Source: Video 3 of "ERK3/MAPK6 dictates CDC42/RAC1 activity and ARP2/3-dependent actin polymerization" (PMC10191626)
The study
The authors ask what the atypical MAP kinase ERK3 (MAPK6) does in the actin cytoskeleton and movement of human mammary epithelial and breast cancer cells, mainly by depleting it.

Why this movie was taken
It belongs to a set of four on random single-cell motility in culture; Videos 1 and 2 are control cells, Videos 3 and 4 ERK3 knockdown (shERK3). This one is knockdown, according to the caption; the frames carry no genotype label. Cells are human MDA-MB231 on a collagen-coated chamber slide. Green is GFP: the legend says MDA-MB231-GFP, the methods GFP-actin, so which is unsure. Single panel, confocal, 10x objective, field about 1500 µm wide, one frame every 30 min. Cells were tracked automatically in Imaris; coloured lines appear to be tracks, coloured by time (bar by the clock). Small pale marks on cells are probably tracking spots (unsure). Printed clock 0 to about 20 h 30 min. Scale bar 100 µm.

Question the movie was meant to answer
How do ERK3-knockdown cells move over about 20 h (speed, path, net displacement), for comparison with controls?

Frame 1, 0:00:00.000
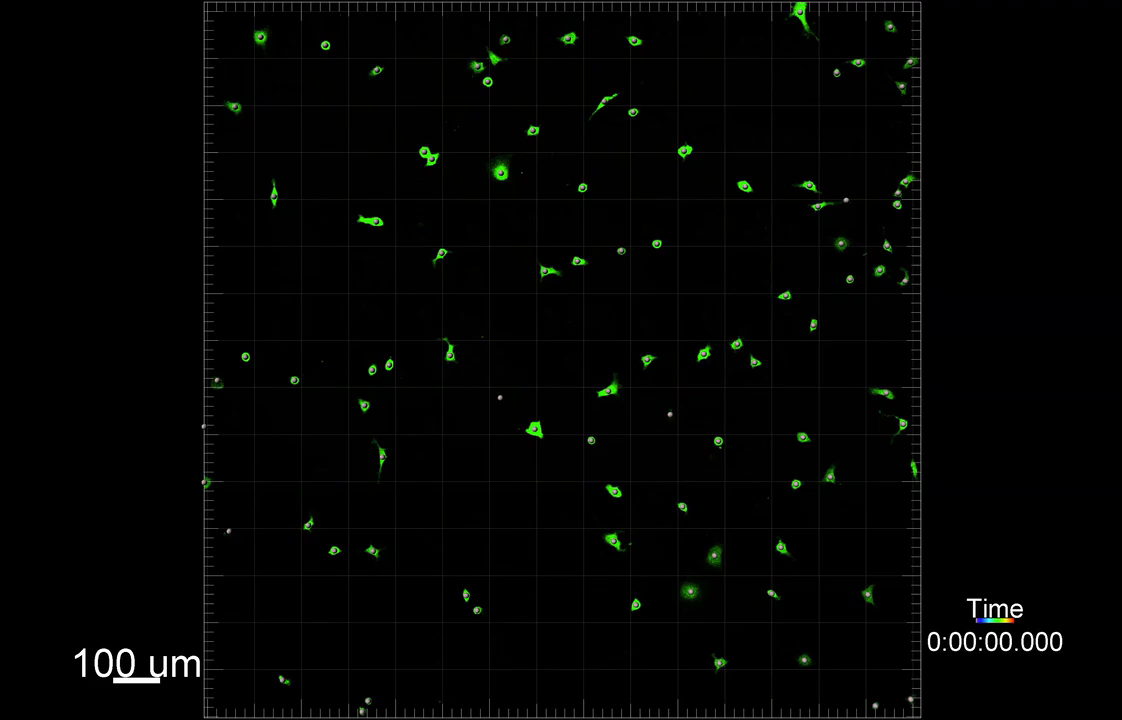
These are isolated human breast cancer cells on collagen, each free to choose its own direction, with no wound or apparent gradient to guide it. MDA-MB231 is a mesenchymal-like line with weak cell-cell adhesion. In such cells generally, Rac1 and Cdc42 drive Arp2/3-dependent actin branching that pushes out a leading edge, integrins grip the collagen, and myosin II pulls the rear forward. Speed depends on how well this cycle runs, and net displacement also on how long a cell keeps one front. The experiment asks whether the cycle still works when ERK3, a kinase suspected of acting on actin, is depleted; the knockdown itself is known only from the caption.

At time zero the population is mixed. Many cells are small and round with no evident front, probably weakly spread, though some may be dividing or dying. Others are wedge-shaped or drawn into spindles with one or two thin extensions, so depletion has not abolished protrusion or polarity. A few are broad and dim, probably flatter. Most cells lie many cell widths apart, so collisions should rarely steer them. The GFP outlines cell shape, but at 10x it cannot resolve actin filaments. No tracks exist yet, so shape hints at readiness to move, not at movement.

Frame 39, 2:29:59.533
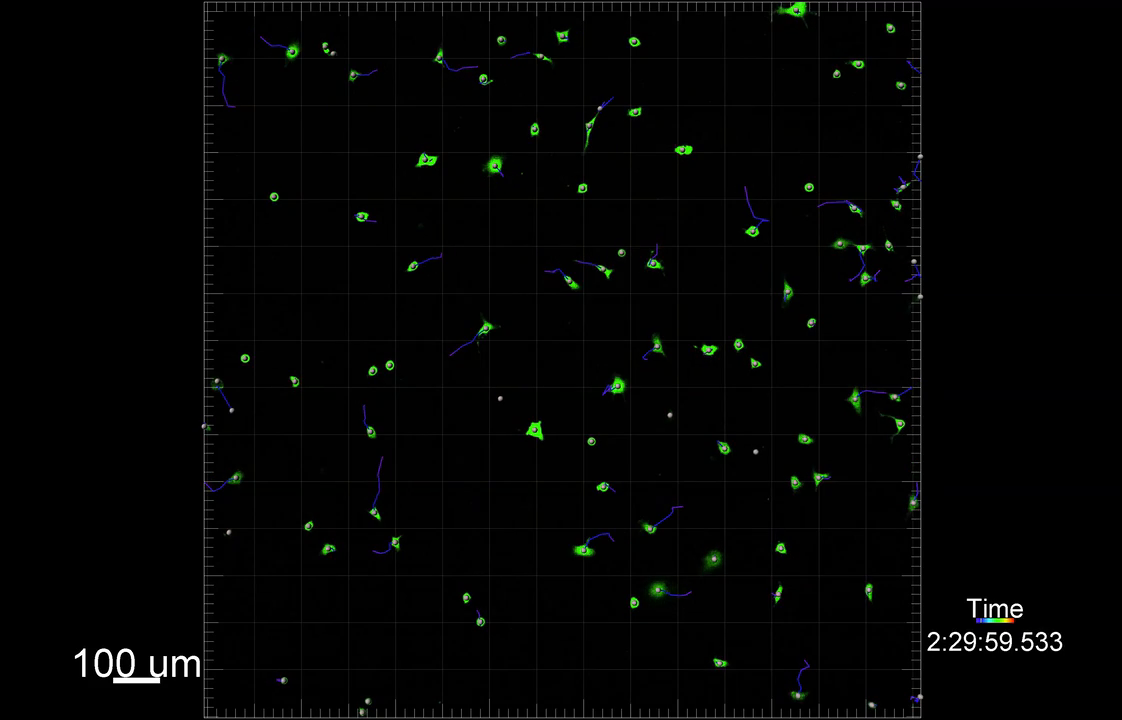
ERK3-depleted cells can run the full crawling cycle: over 2.5 h the fastest carry their bodies roughly 100 µm or a little more, about 40-50 µm/h, so fronts, grip and rear retraction still work in them. Neighbours head different ways while others stay put, which rules out stage drift and fits undirected migration. Several early paths are fairly straight, so those cells keep one front for an hour or more; another runs straight for the first hour, then slows and turns, probably replacing its front.

Shape predicts movement only loosely. Many small round cells have not moved, consistent with weak adhesion, yet one became wedge-shaped and set off. A well-spread triangular cell stays in place, probably because its protrusions pull against each other, whereas a broad, dim cell travels about 70 µm. One stationary spindle rounded up by 2 h; retraction or entry into mitosis could explain that. How depletion changes speed needs the controls.

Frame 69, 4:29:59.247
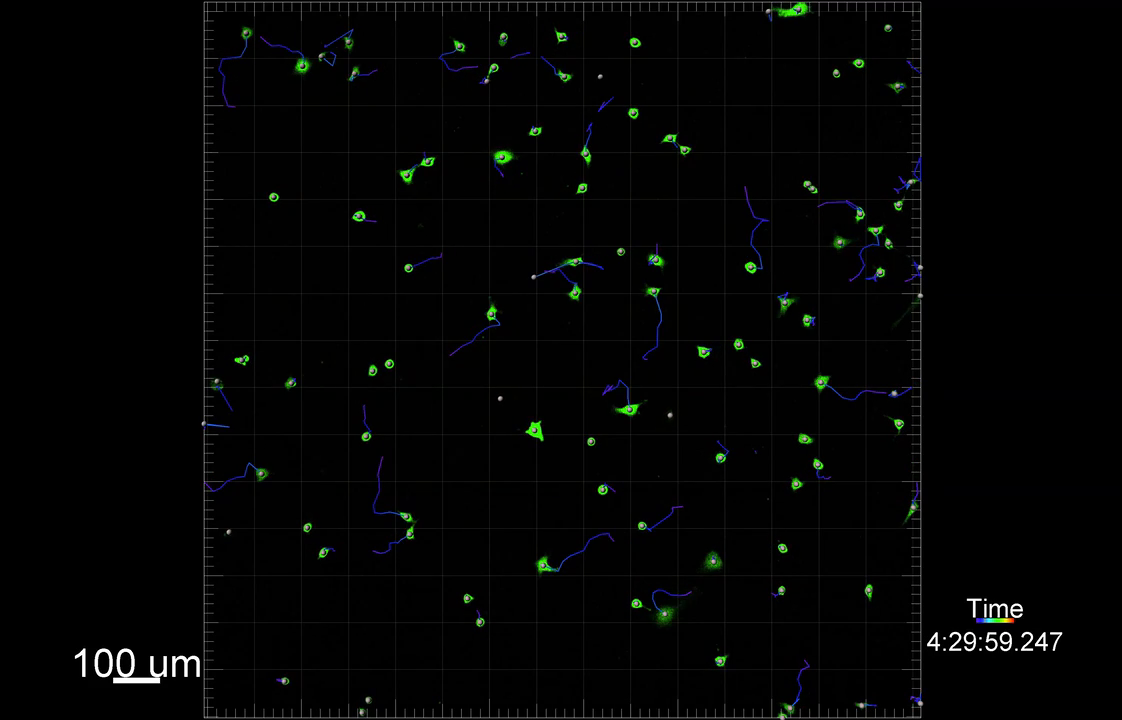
The ERK3-depleted cells now show how an individual path bends, stops or reverses: protrusion still drives fast movement, but the front is often replaced or lost. One cell near the middle covers about 110 µm in 2 h, stretching a long process ahead of its body at 4:00 and becoming compact by 4:30, as a rear released from the collagen would allow. Nearby, one cell turns sharply, another retraces its path, and the broad, dim cell curves through a U-turn, so they keep their speed but lose net displacement. Several earlier movers, in contrast, stop and round up, probably through loss of protrusion and adhesion, though mitosis could round some.

Two stationary round cells toward the left divide. The one nearer the top is single at 2:00 and two small bodies at 2:30, and by 4:30 these have spread and moved well apart; the other is two bodies at 3:00 and begins to spread by 4:30. Depletion has therefore not blocked mitosis, and some cells that stay round are in the cell cycle rather than merely failing to grip. A third, wide body becomes two by 3:30, by division or parting neighbours.

The triangular cell remains anchored, and many round cells still have not moved. A few straight tracks end away from any cell, so they are probably linking errors, not sprints.

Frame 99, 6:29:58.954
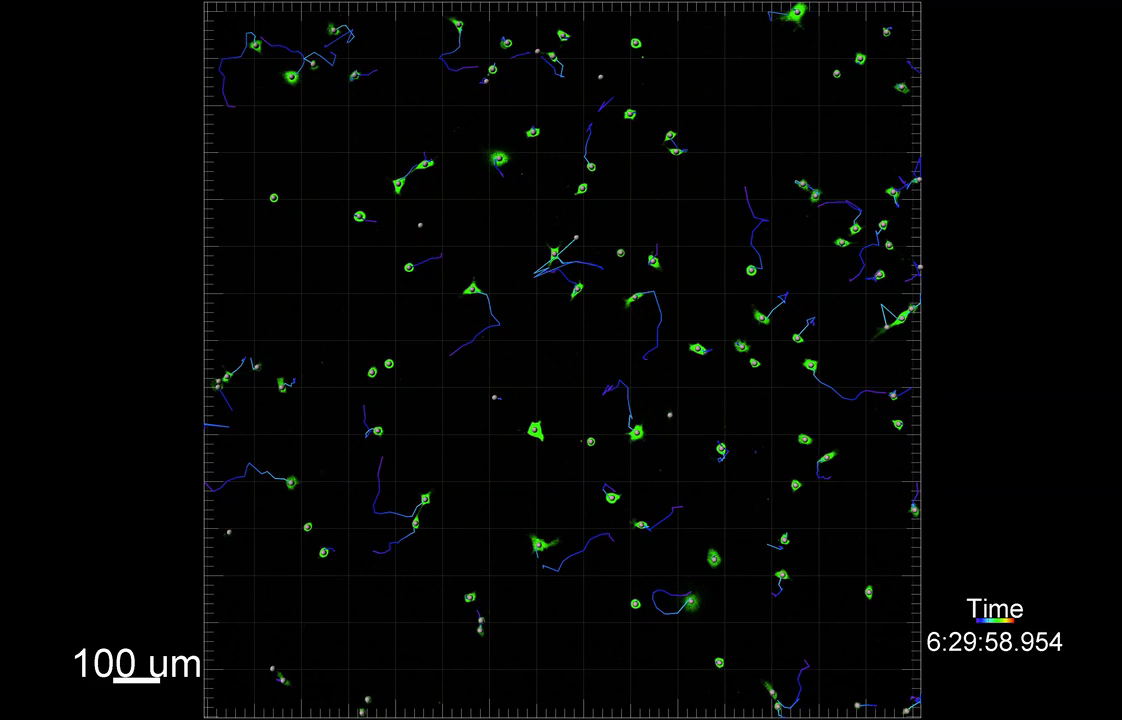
The ERK3-depleted cells keep crawling, but the fastest I can follow now cover only about 60-70 µm in 2 h, slower than the earlier sprinters. The broad, dim cell shows best why speed and net displacement differ: it has almost closed its loop, ending roughly 20 µm from its start after a path of about 200 µm. Its protrusion and retraction clearly work; what it lacks is a lasting direction.

Movement can also switch on late. Two neighbours that had been jittering in place set off in nearly the same direction, one stretching into a spindle by 5:30 and shortening by 6:00, as when a stuck rear lets go. With no visible cue, their shared heading may be chance.

Division can switch it on too. A round cell near the left edge that had not moved turns lobed at 4:30 and is two bodies by 5:30; these spread and by 6:30 lie about 65 µm apart, so both daughters crawl at once. Lower in the field another round cell becomes two at 5:00. Several former movers have instead stayed round and single throughout, so lost protrusion or adhesion is likelier for them than mitosis. One round cell briefly breaks into several bright points and is compact again at 6:00, so these were probably short-lived extensions or blebs. The triangular cell remains anchored.

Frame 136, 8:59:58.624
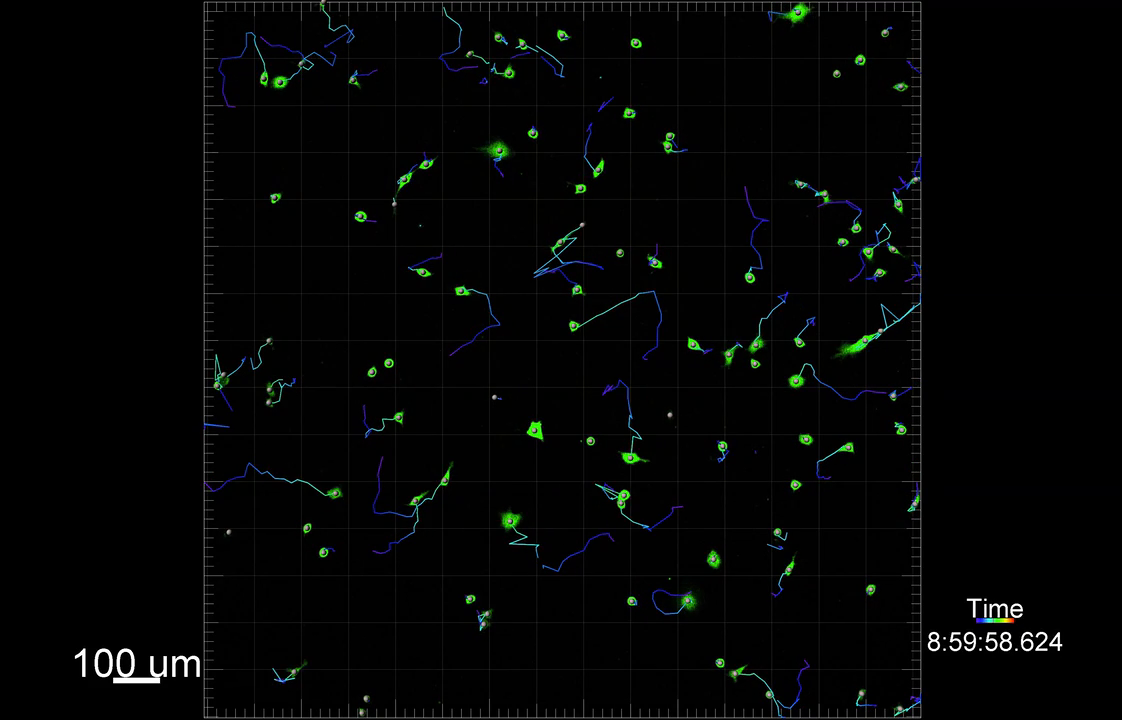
Rounding now looks like a reversible pause in these ERK3-depleted cells. Three former movers that had rounded up spread again into wedges or short spindles, and at least two crawl off single. That argues against death or mitosis for those cells and fits renewed protrusion and grip.

The population is slowing gradually: well-separated cells average about 14 µm/h in this interval against about 17 µm/h in the first 2.5 h. The fastest cells have not slowed, however. The spindle near the middle keeps its heading for about 125 µm in 2 h, then slows and turns compact by 9:00, so a persistent front still gives large net displacement, and a very long cell that entered from the right edge crawls about 95 µm inward. Another long-distance mover turns back and broadens, while the broad, dim cell that had looped now stays put, so the same cell can switch between crawling and pausing.

A crawling cell also meets a stationary neighbour by 7:30 and stops beside it through 9:00. Contact may have suppressed its front, as in contact inhibition of locomotion, but it has not repolarised away. The triangular cell and many round cells remain in place.

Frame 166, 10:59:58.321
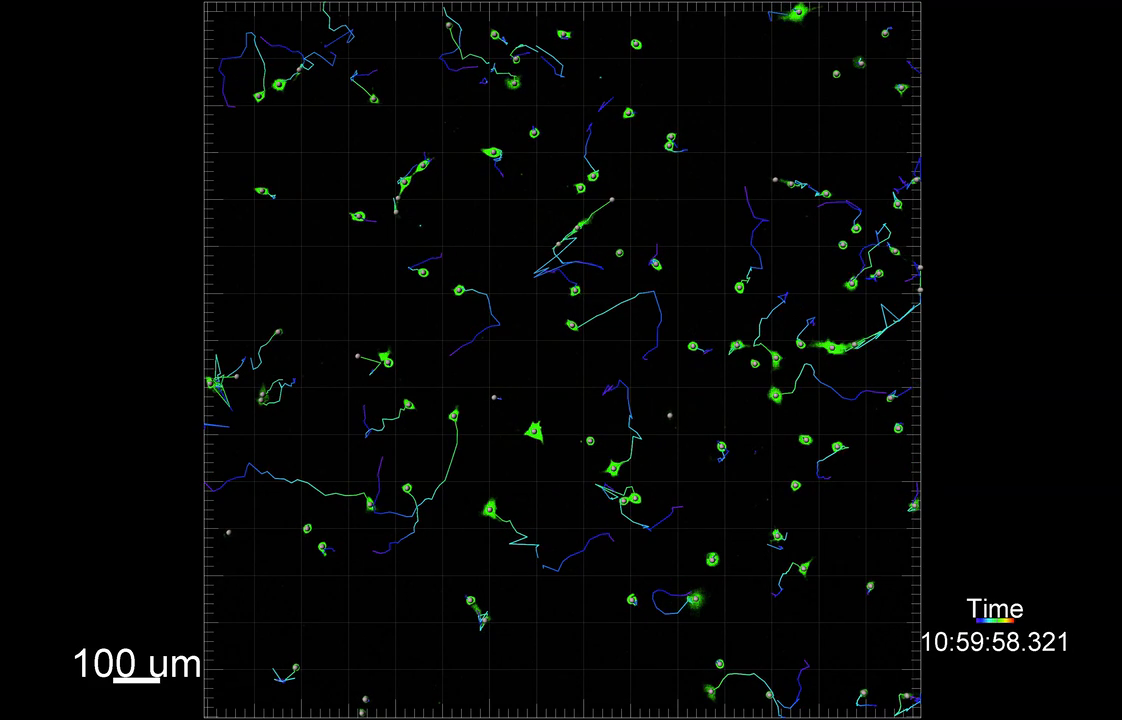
Protrusion and net movement come apart clearly in these ERK3-depleted cells. A formerly compact cell near the middle reaches forward about 20 µm by 10:30, then pulls back to its 9:00 position, probably because the new front did not grip well enough or the rear never let go. Another cell flattens and dims at 10:00, then is compact and bright by 11:00 without going anywhere. A broad cell waits 1.5 h, then contracts into a wedge and advances about 35 µm within the last half hour, so it probably needed to settle on one front.

Sustained crawling persists too: one cell left of centre shortens from a spindle yet covers about 130 µm in 2 h, and another about 80 µm.

A cell paused beside a round neighbour stretches away by 10:30 and moves about 45 µm. So delayed a departure could be chance repolarisation as easily as contact inhibition. The triangular cell stays anchored.

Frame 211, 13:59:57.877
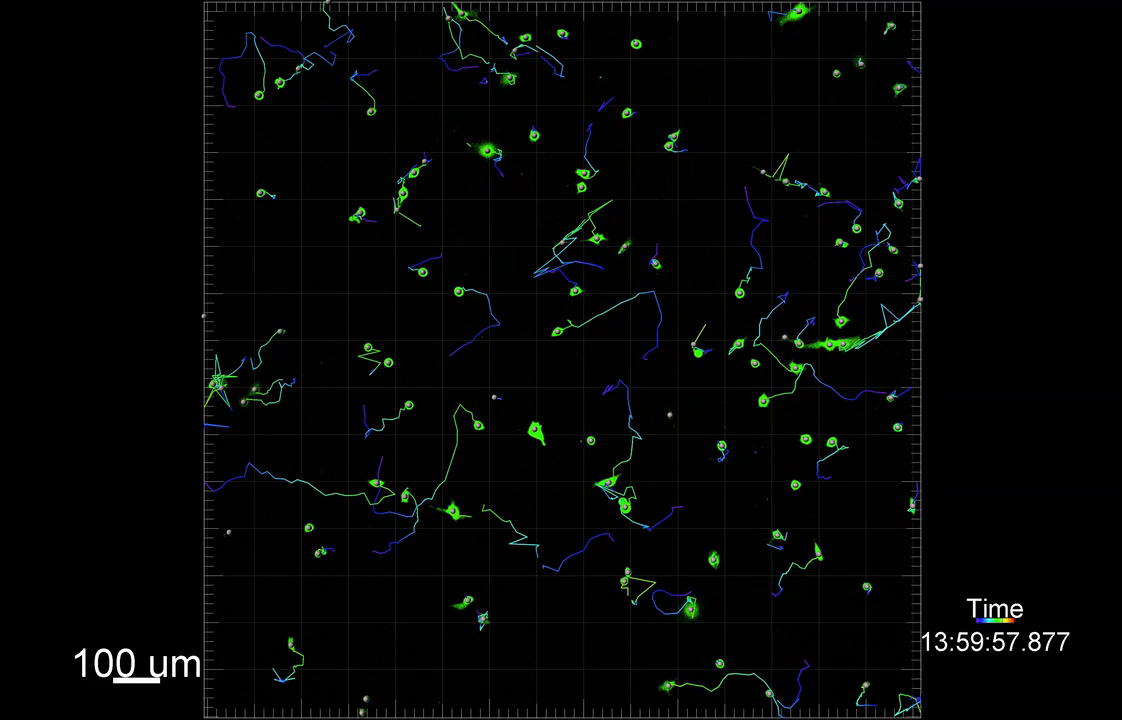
Two ERK3-depleted cells near the left centre give the clearest sign so far of contact steering. One former long-distance mover approaches a compact neighbour, almost touches it by 12:30, then reverses and is about 45 µm off its closest point by 14:00. That fits contact inhibition of locomotion better than the earlier delayed departure, but one encounter cannot exclude a chance turn, and the pair that met at 7:30 is still joined, so contact does not always repel.

Sustained crawling continues, with a wedge and a broad cell each covering roughly 80-90 µm in 3 h. The wedge's track breaks partway, so automatic tracking would underestimate that cell's net displacement.

Lower in the field, one long-stationary round cell divides: it is two-lobed at 11:30, two small bodies at 12:30, briefly overlapping at 13:00, and two similar round cells from 13:30. A round cell at upper right also becomes two bodies at 13:30, still touching at 14:00. Depleted cells therefore keep dividing half a day into the movie.

The long-anchored triangular cell draws in corners to a teardrop with one tail, probably resolving competing protrusions, but its body has not moved.

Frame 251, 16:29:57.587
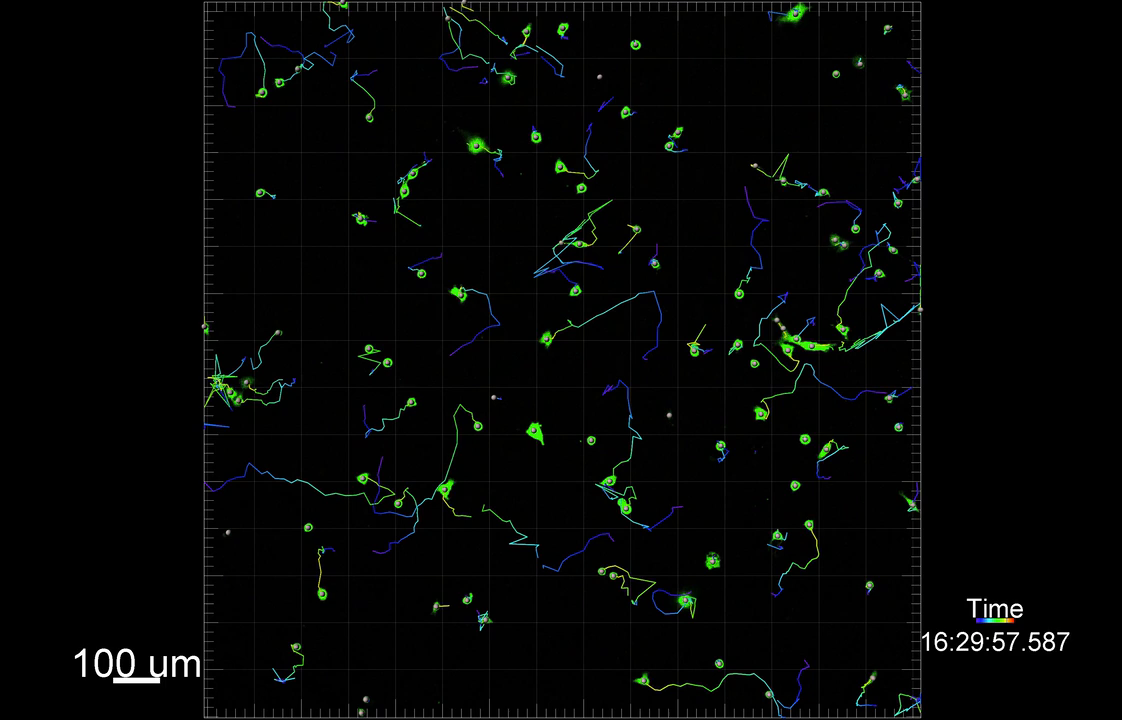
The ERK3-depleted cells split into those whose protrusions commit to a direction and those that cycle in place. Lower left, a cell that had made little net progress drifts slowly until 15:00, covers roughly 55 µm in the next hour, then slows, about 85 µm in all; late onset therefore still happens after 14 h. It had been two-lobed and is one body by 14:30, so a failed division or strong blebbing may have preceded its departure. The wedge at the bottom keeps its heading for another 50 µm.

A paused long-distance mover instead throws out several points at 15:30, is round at 16:00 and broad again at 16:30. Another cell lower down alternates between broad and compact. Neither gets anywhere, probably because no front gains lasting grip or dominance, though half-hourly sampling could hide faster cycles.

The two cells that nearly touched at 12:30 have drifted further apart, each moving away, which modestly strengthens contact steering. The lower daughter pair shifts about 25-55 µm but stays close, small and round. The newly divided pair at upper right instead flattens and dims from 15:00, so those daughters regain adhesion within about 2 h without crawling away. The triangular cell remains anchored.

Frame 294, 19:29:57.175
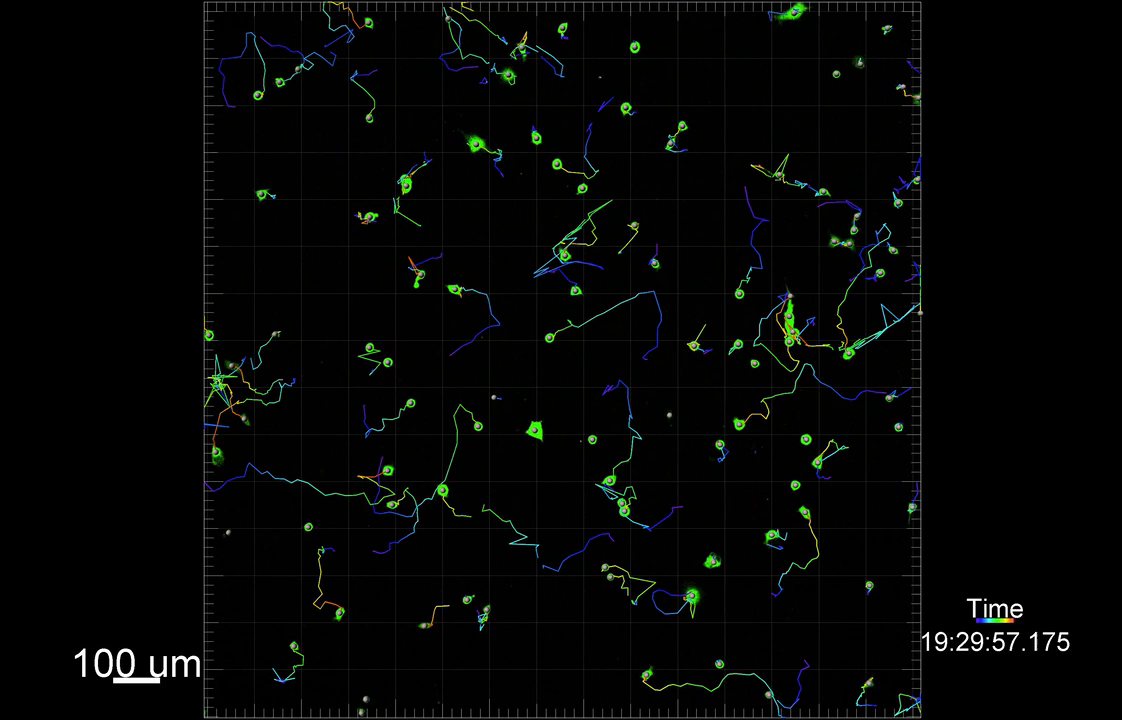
The longest ERK3-depleted cell, at right, turns a corner. Having crawled in from the right edge, it lay against a compact neighbour and by 15:00-16:00 had pushed a faint, forked process past it. At 16:30 its body still lies along the old axis, roughly 110 µm long; by 18:00 the upper branch has thickened as the body moves into it and the old arm thins, and by 19:30 only the new axis remains, its centre about 80 µm further on. Probably one branch of the fork gained grip and myosin II retracted the rear. The compact cell and a newly arrived wedge touch it, so tracking spots there are unreliable.

A crowded group at the left edge loosens, with one cell ending about 130 µm away after 3 h, as weak adhesion or contact inhibition would allow. The lower-left late starter turns sharply and covers about 50 µm more. At upper right, a round cell still for hours is two-lobed at 17:30 and two bodies by 18:30, another division.

Several long-distance movers, including the bottom wedge, now barely advance, and some have rounded. Well-separated cells average about 9 µm/h, half the early pace, so the population has slowed even if single pauses can reverse.

The anchored triangular cell regains corners, so any resolution of its competing protrusions was brief. The lower daughter pair stays close.

